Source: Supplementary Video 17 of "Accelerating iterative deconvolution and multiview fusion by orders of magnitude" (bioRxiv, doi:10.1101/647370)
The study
The authors develop deconvolution, registration and deep-learning methods for microscopes including the dual-view light-sheet microscope (diSPIM), which images a sample through two perpendicular objectives. They test a 3D neural network (DenseDeconNet) on live C. elegans embryos.

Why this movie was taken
It compares network outputs with raw and conventionally deconvolved data on a living embryo on a glass coverslip. The strain is probably BV24 (GFP::HIS-72 histone, marking nuclei; it also carries an mCherry membrane marker, apparently not shown). Grey: nuclear signal. Five columns, left to right: raw View A, raw View B, traditional joint deconvolution of both views (the training reference), network given a single view, network given both views. Top row XY, bottom row ZY, of the same embryo; whether these are projections or slices is not stated. Bleaching was corrected. The printed clock runs from 02:25 to 07:14 hpf (read as h:min), about 1 min per frame over 290 frames. Scale bar 5 µm.

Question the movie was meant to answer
How do the embryo's nuclei appear over development in each of the five versions, in the lateral and axial directions?

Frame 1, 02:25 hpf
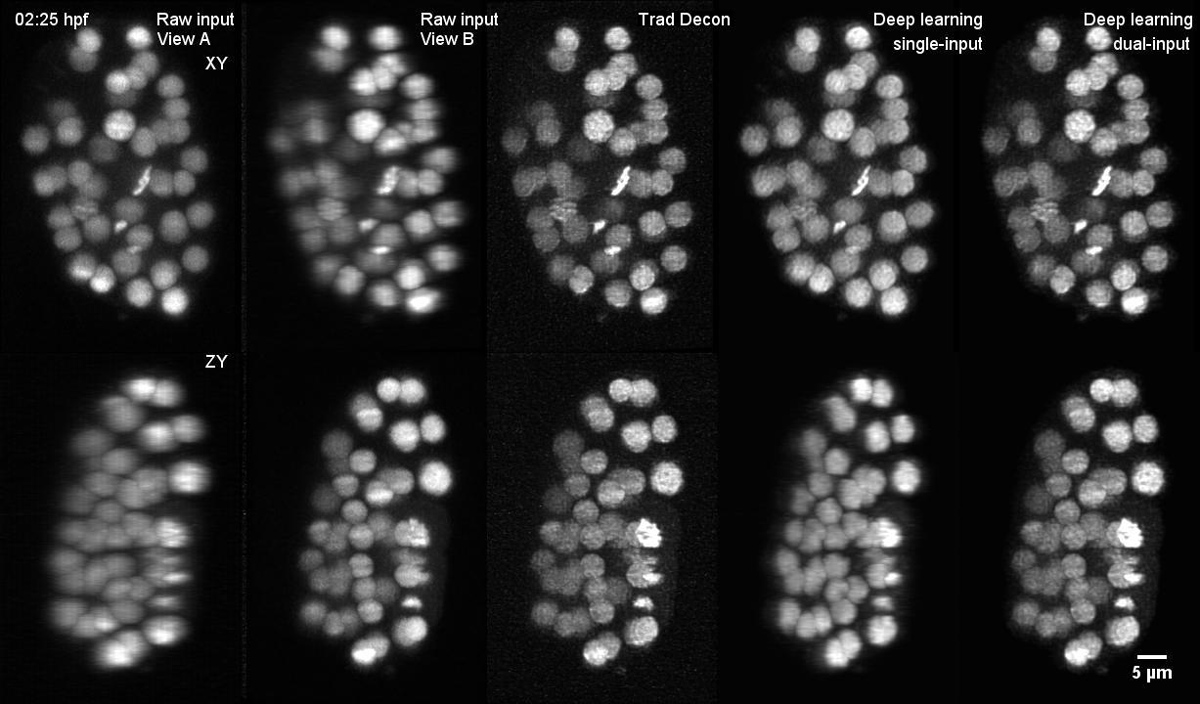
This is a live C. elegans embryo, with nuclei marked (probably) by GFP::HIS-72, an H3.3 histone that packages DNA in almost every cell. The signal therefore reports chromatin: round, evenly filled nuclei in interphase, compact bright bars when chromosomes condense for mitosis. From other work, the lineage is nearly invariant; rapid divisions without growth partition a fixed volume inside the eggshell, so cells and nuclei get smaller as they multiply, while gastrulation moves gut, germline and mesoderm precursors inward. Most divisions finish before the embryo elongates into a worm. The test is whether each reconstruction can keep separating nuclei as they shrink and crowd, especially along the axial direction.

At 02:25 hpf the embryo is in this proliferative phase, probably mid-gastrulation. Dozens of separate nuclei fill an ovoid with no worm shape yet. Most are in interphase, but near one surface a cell holds its chromosomes in a dense plate, probably metaphase, and two smaller bright bodies nearby are condensed chromatin, perhaps separating sisters or other dividing cells. One conspicuously large, bright nucleus may belong to a cell yet to divide. Dimmer nuclei on the far side probably reflect depth rather than less histone, and View A's axial stretching is optical blur, not nuclear shape.

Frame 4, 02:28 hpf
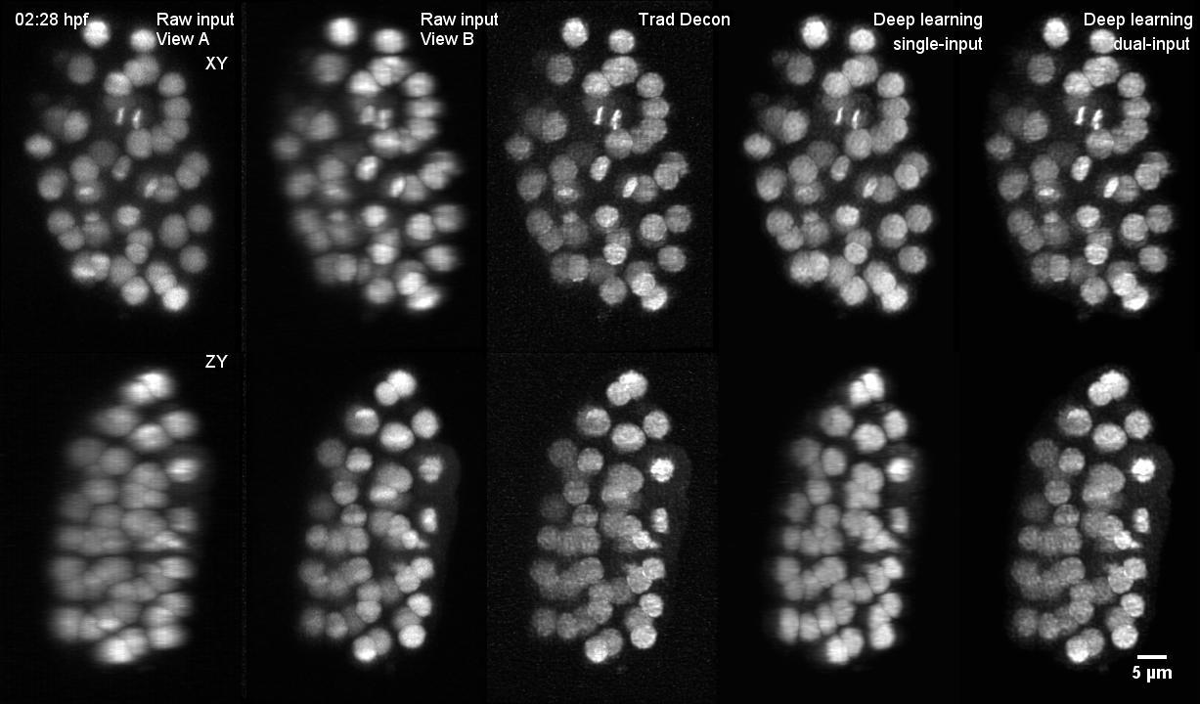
Several cells pass through mitosis within about three minutes. The large bright nucleus was indeed preparing to divide: its chromatin condenses into coarse threads by 02:26, forms a single metaphase plate by 02:27, and splits into two parallel bars, early anaphase, by 02:28. From other work, separase cuts the cohesin holding sister chromatids together, and worm chromosomes are holocentric, attaching to spindle microtubules along their length, which probably explains why the bars stay straight.

The earlier metaphase cell is further along. Its plate splits by 02:26, and the sister masses move apart and swell into small ovals as chromatin decondenses and nuclei probably re-form. The two small bright bodies also round up into a pair of small nuclei, supporting the sister interpretation. A dimmer, deeper cell probably divides too.

Most other nuclei stay in interphase, so division is not embryo-wide. Axially, the dual-input network preserves the condensing threads that the single-input version blurs.

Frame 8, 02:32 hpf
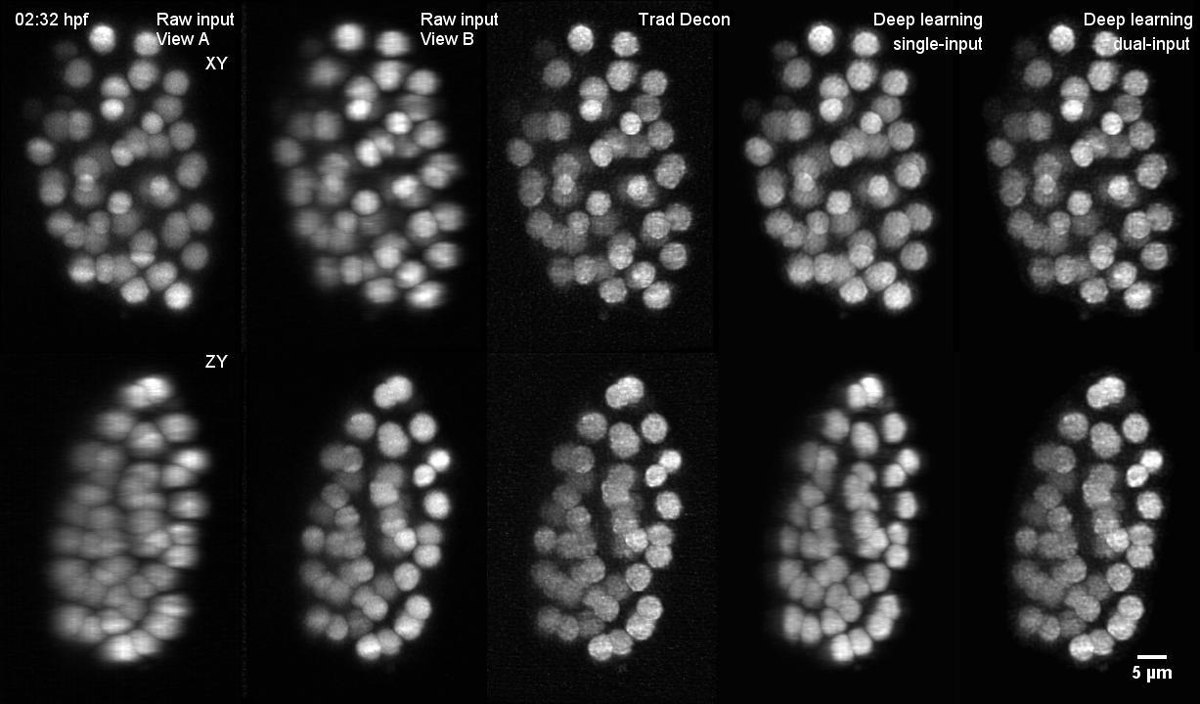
The cells caught dividing earlier leave mitosis and rebuild interphase nuclei. In the cell that was in anaphase at 02:28, the two chromatin bars move apart and become compact, irregular masses by 02:29, still lumpy at 02:30. They round up by 02:31 and at 02:32 are two small, bright, smooth-edged nuclei, so the trip from anaphase to rounded nuclei takes about three to four minutes. They are brighter than their neighbours probably because the chromatin is still compact. The sisters of the earlier metaphase cell, a few minutes ahead, have already swollen into rounder nuclei.

A faint haze around the dividing surface cells at 02:28 shrinks and is gone by about 02:31. Probably, unincorporated histone spread through the cytoplasm when the nuclear envelope broke down and was re-imported as envelopes re-formed.

No clear metaphase plate remains at 02:32, so this local round of divisions has ended with more, smaller nuclei.

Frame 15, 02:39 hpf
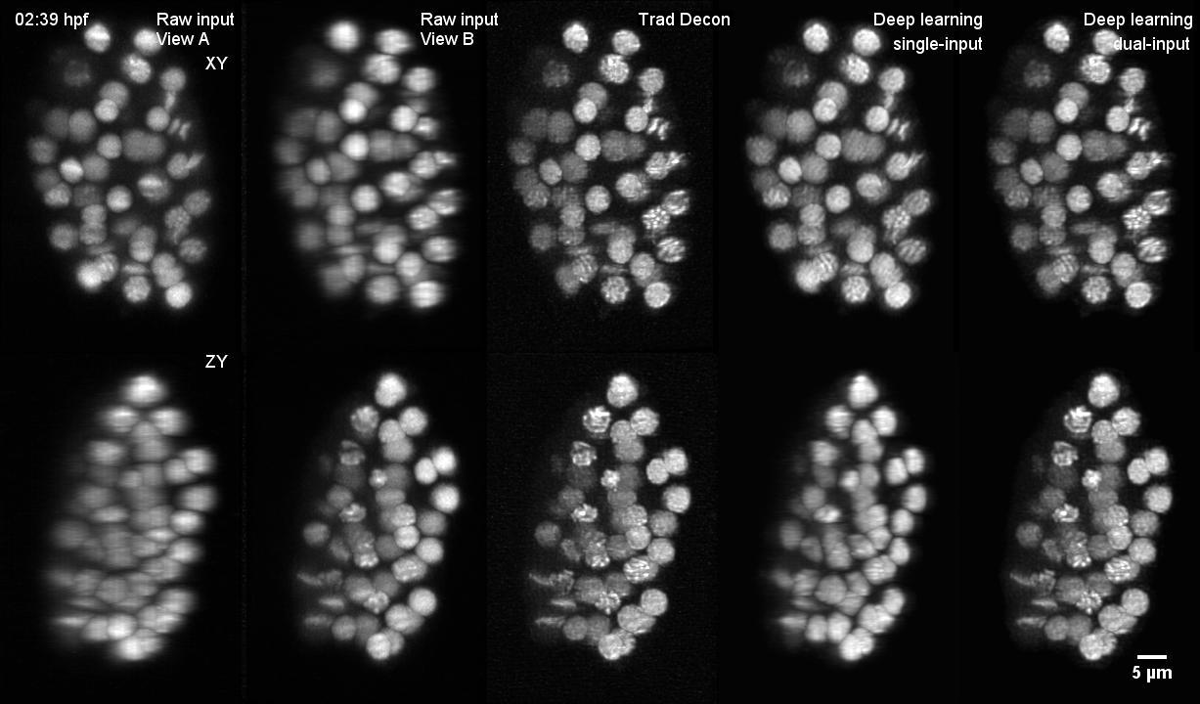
A new and much broader round of mitosis begins after a lull. Until about 02:35 nearly all nuclei stay smooth. Then one cell near the lateral surface condenses its chromatin into coarse threads by 02:37, forms a metaphase plate by 02:38 and splits it into two parallel bars, anaphase, by 02:39, matching the pace of the earlier divisions. Many neighbours follow: by 02:39 their nuclei are resolved into separate threads, prophase, and flat bars at the far side are probably plates or separating sisters.

The recently born sister nuclei stay round and smooth, so entry depends on each cell's own clock. In other work, related cells, especially in the AB lineage, divide nearly together because they inherit similar cycle lengths; this group is probably such a cohort, though lineage is not traced here. Cyclin-dependent kinase probably drives the condensation. Raw View A also shows some of the threads, arguing against a reconstruction artefact; axially, the single-input network merges many of them.

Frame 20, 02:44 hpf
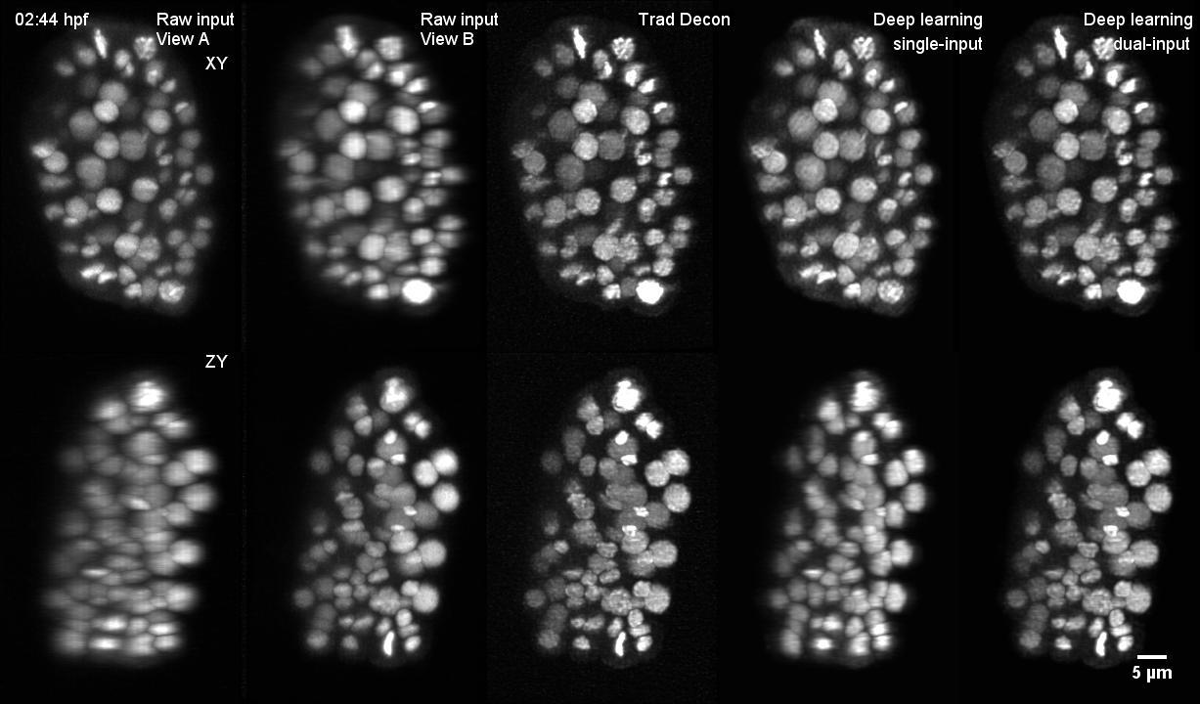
The broad mitotic round now plays out, and the embryo gains many small nuclei. Cells on the lateral side lead: their chromatin threads compact into plates by 02:40–02:41, plates and paired bars crowd the flank by 02:42, and by 02:44 many sister chromatin masses are rounding into nuclei clearly smaller than their parents'. Cells at the two poles run several minutes later. One is still threaded at 02:43 and forms an edge-on plate at 02:44, while the opposite pole holds another plate, seen nearly face-on in XY and probably as the edge-on bar in ZY.

A central and surface group keeps large, smooth interphase nuclei throughout, probably lineages with longer cycles such as gut or mesoderm precursors. Faint cytoplasmic haze now outlines the embryo, supporting the earlier idea that histone escapes when envelopes break down.

The single-input network underplays the face-on plate and merges neighbouring sisters axially, whereas dual input separates them.

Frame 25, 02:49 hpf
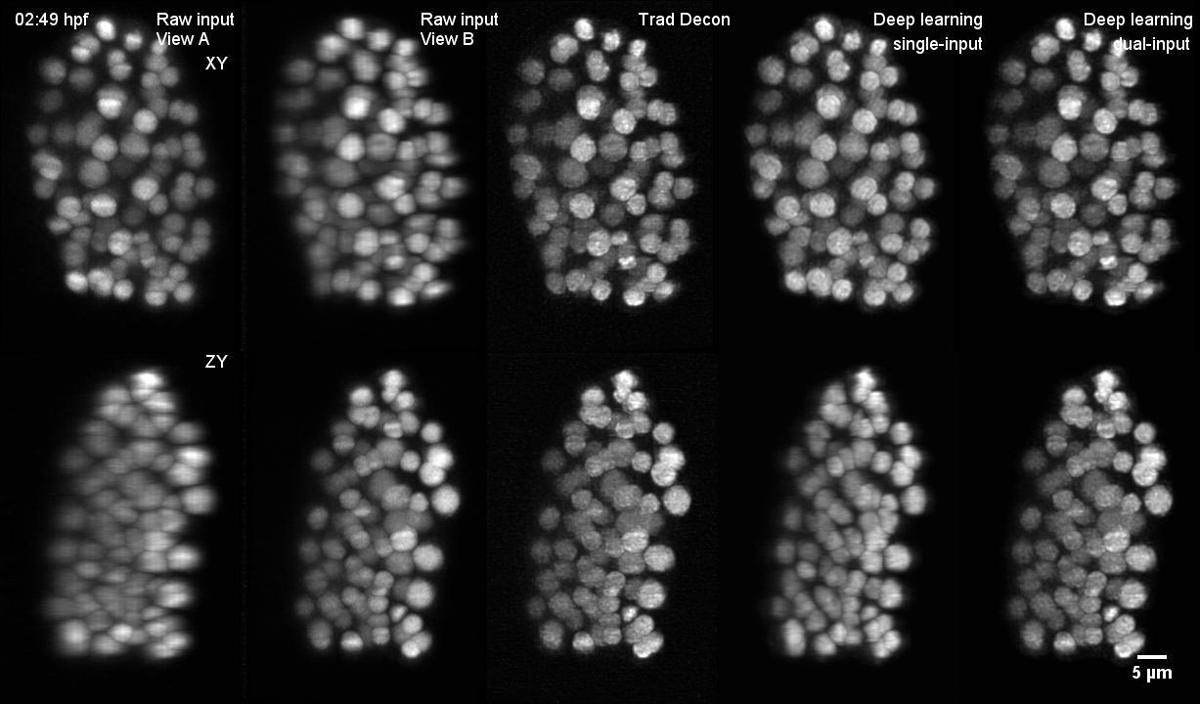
The broad mitotic round is ending, and most of its cells have rebuilt interphase nuclei. By 02:46–02:47 the flank's bars and clumps have swollen into small, smooth, often paired nuclei, probably new sisters. The polar cells finish later: the plates seen at 02:44 give way to separate compact masses over the next two to three minutes, which are rounding but still bright at 02:49. The haze around the embryo also weakens, as expected if free histone is re-imported.

One straggler, beside a large smooth nucleus toward one pole, stays threaded through 02:45. Its chromatin compacts by 02:46–02:47 and is in smaller bright pieces by 02:48, probably anaphase. Its lag again fits lineage-specific cycle timing rather than an embryo-wide trigger.

The large central and surface nuclei remain undivided, so nuclei now differ more in size. Dual input and joint deconvolution keep the straggler's dense chromatin distinct at 02:49, while single input nearly loses it.

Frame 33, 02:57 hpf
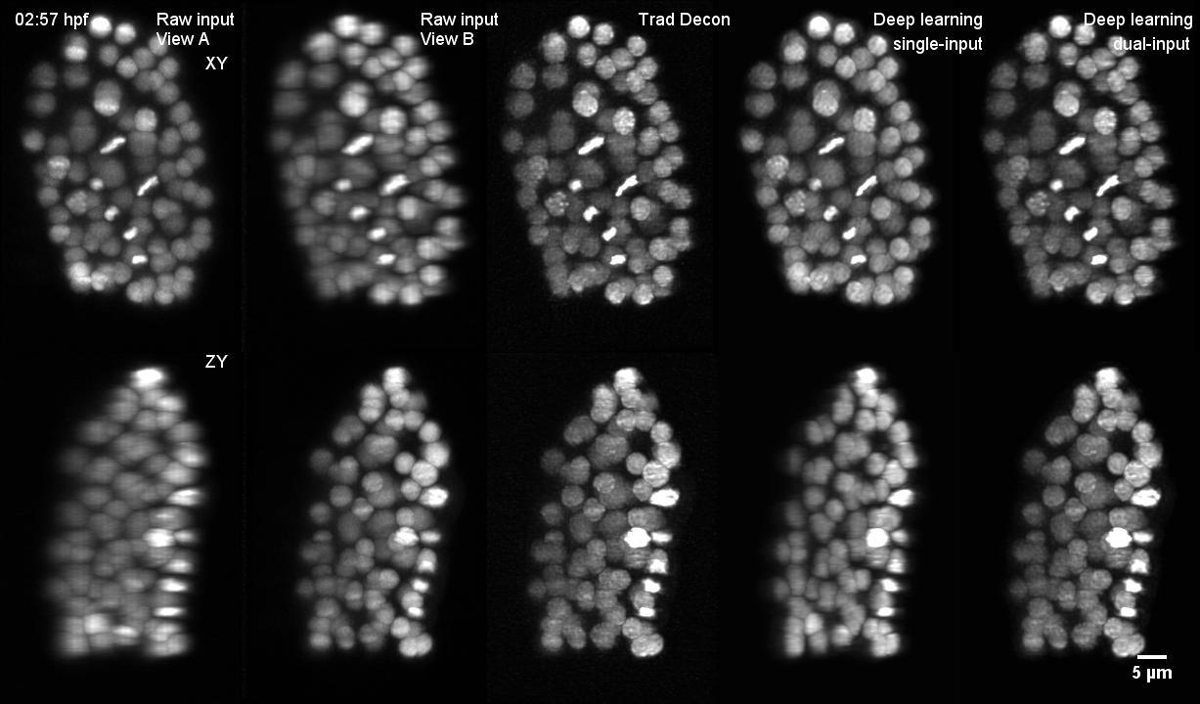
The large surface nuclei that sat out the last round now enter mitosis, as expected of cells with longer cycles. They do so in staggered succession. Two cells on the broad exposed face show grainy chromatin by 02:52 and coarse threads by 02:53. One forms a plate at 02:54 and has separated sister masses by 02:56, while its neighbour lags slightly and has two separate masses by 02:57. Two more cells, nearer mid-embryo, are still threaded at 02:56 and hold dense plates at 02:57, and another nucleus is speckled, probably in prophase.

Their superficial position makes my earlier gut suggestion less likely for these cells. They could be epidermal or neural precursors, or mesoderm not yet internalised; lineage is not traced, so the identity stays open. The 02:49 straggler has returned to interphase, and the flank's small nuclei stay smooth, probably because they have only recently divided.

All versions retain the compact plates and bars, but at 02:56 the single-input network smooths away threads axially that dual input resolves.

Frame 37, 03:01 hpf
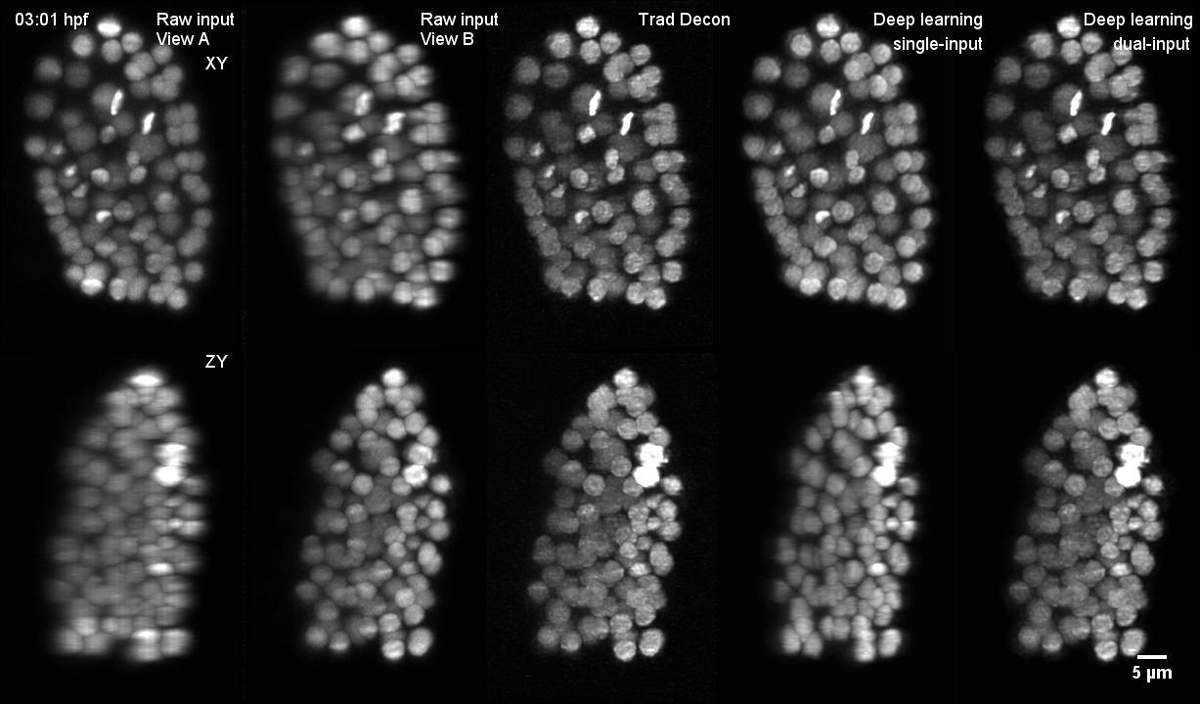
Mitosis spreads from cell to cell across the exposed surface, reaching the large nuclei nearer the far pole last. One mid-embryo plate splits into parallel bars at 02:58 and into well-separated sister masses by 02:59. By 03:01 both mid-embryo plates are gone, leaving smaller, rounding chromatin masses. The speckled flank nucleus was indeed in prophase: it gathers its chromosomes at 02:58, forms a plate at 02:59 and separates by 03:00. Two large nuclei toward the pole then condense into threads, and both hold plates by 03:01. This order could look like a travelling signal, but small offsets between related cells' cycles are probably enough to explain it.

The last two plates are edge-on in XY but broad discs in ZY, so their spindles probably lie parallel to the embryo surface. If so, both daughters should start out superficial. In other work, such coplanar divisions spread the remaining surface cells while others move inside during gastrulation (PMC3583717), so the orientation does not by itself point to one fate. Dual input keeps the 02:59 threads axially, while single input turns them into streaks.

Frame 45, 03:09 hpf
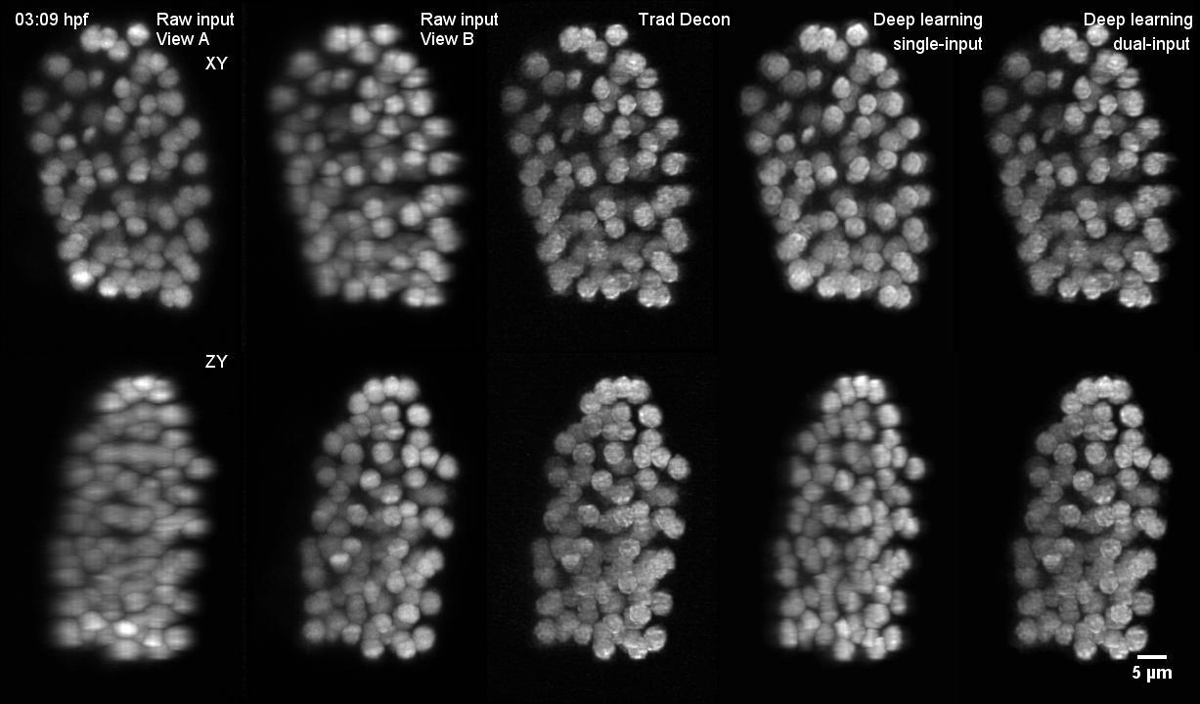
The surface cohort completes mitosis and the embryo returns to a mostly interphase state. The two plates at 03:01 do not split together: one has become paired sister masses by 03:02 while its neighbour still looks plate-like, then separates by 03:03. All round up by 03:05 and are close to smooth by 03:06, so decondensation again takes only a few minutes. In ZY the daughters line up along the exposed surface, supporting the idea of spindles parallel to it.

Beneath them a large, dim nucleus that sat out earlier rounds now divides. Its chromatin streaks at 03:05, forms a thin edge-on plate by 03:06, splits into two parallel bars at 03:07 and lies in two separated small masses by 03:08. A second large dim nucleus nearby becomes streaky at about the same time and probably divides too. Their depth, size and lateness suggest gut precursors, but lineage is not traced. Nuclei also shift position, and the single bright one at one pole gives way to a row by 03:08, so cells have probably rearranged or the embryo has turned slightly.

Most grain in the joint and dual-input nuclei at 03:09 has no match in the raw views, but one nucleus is also faintly speckled in View B, perhaps just starting prophase.

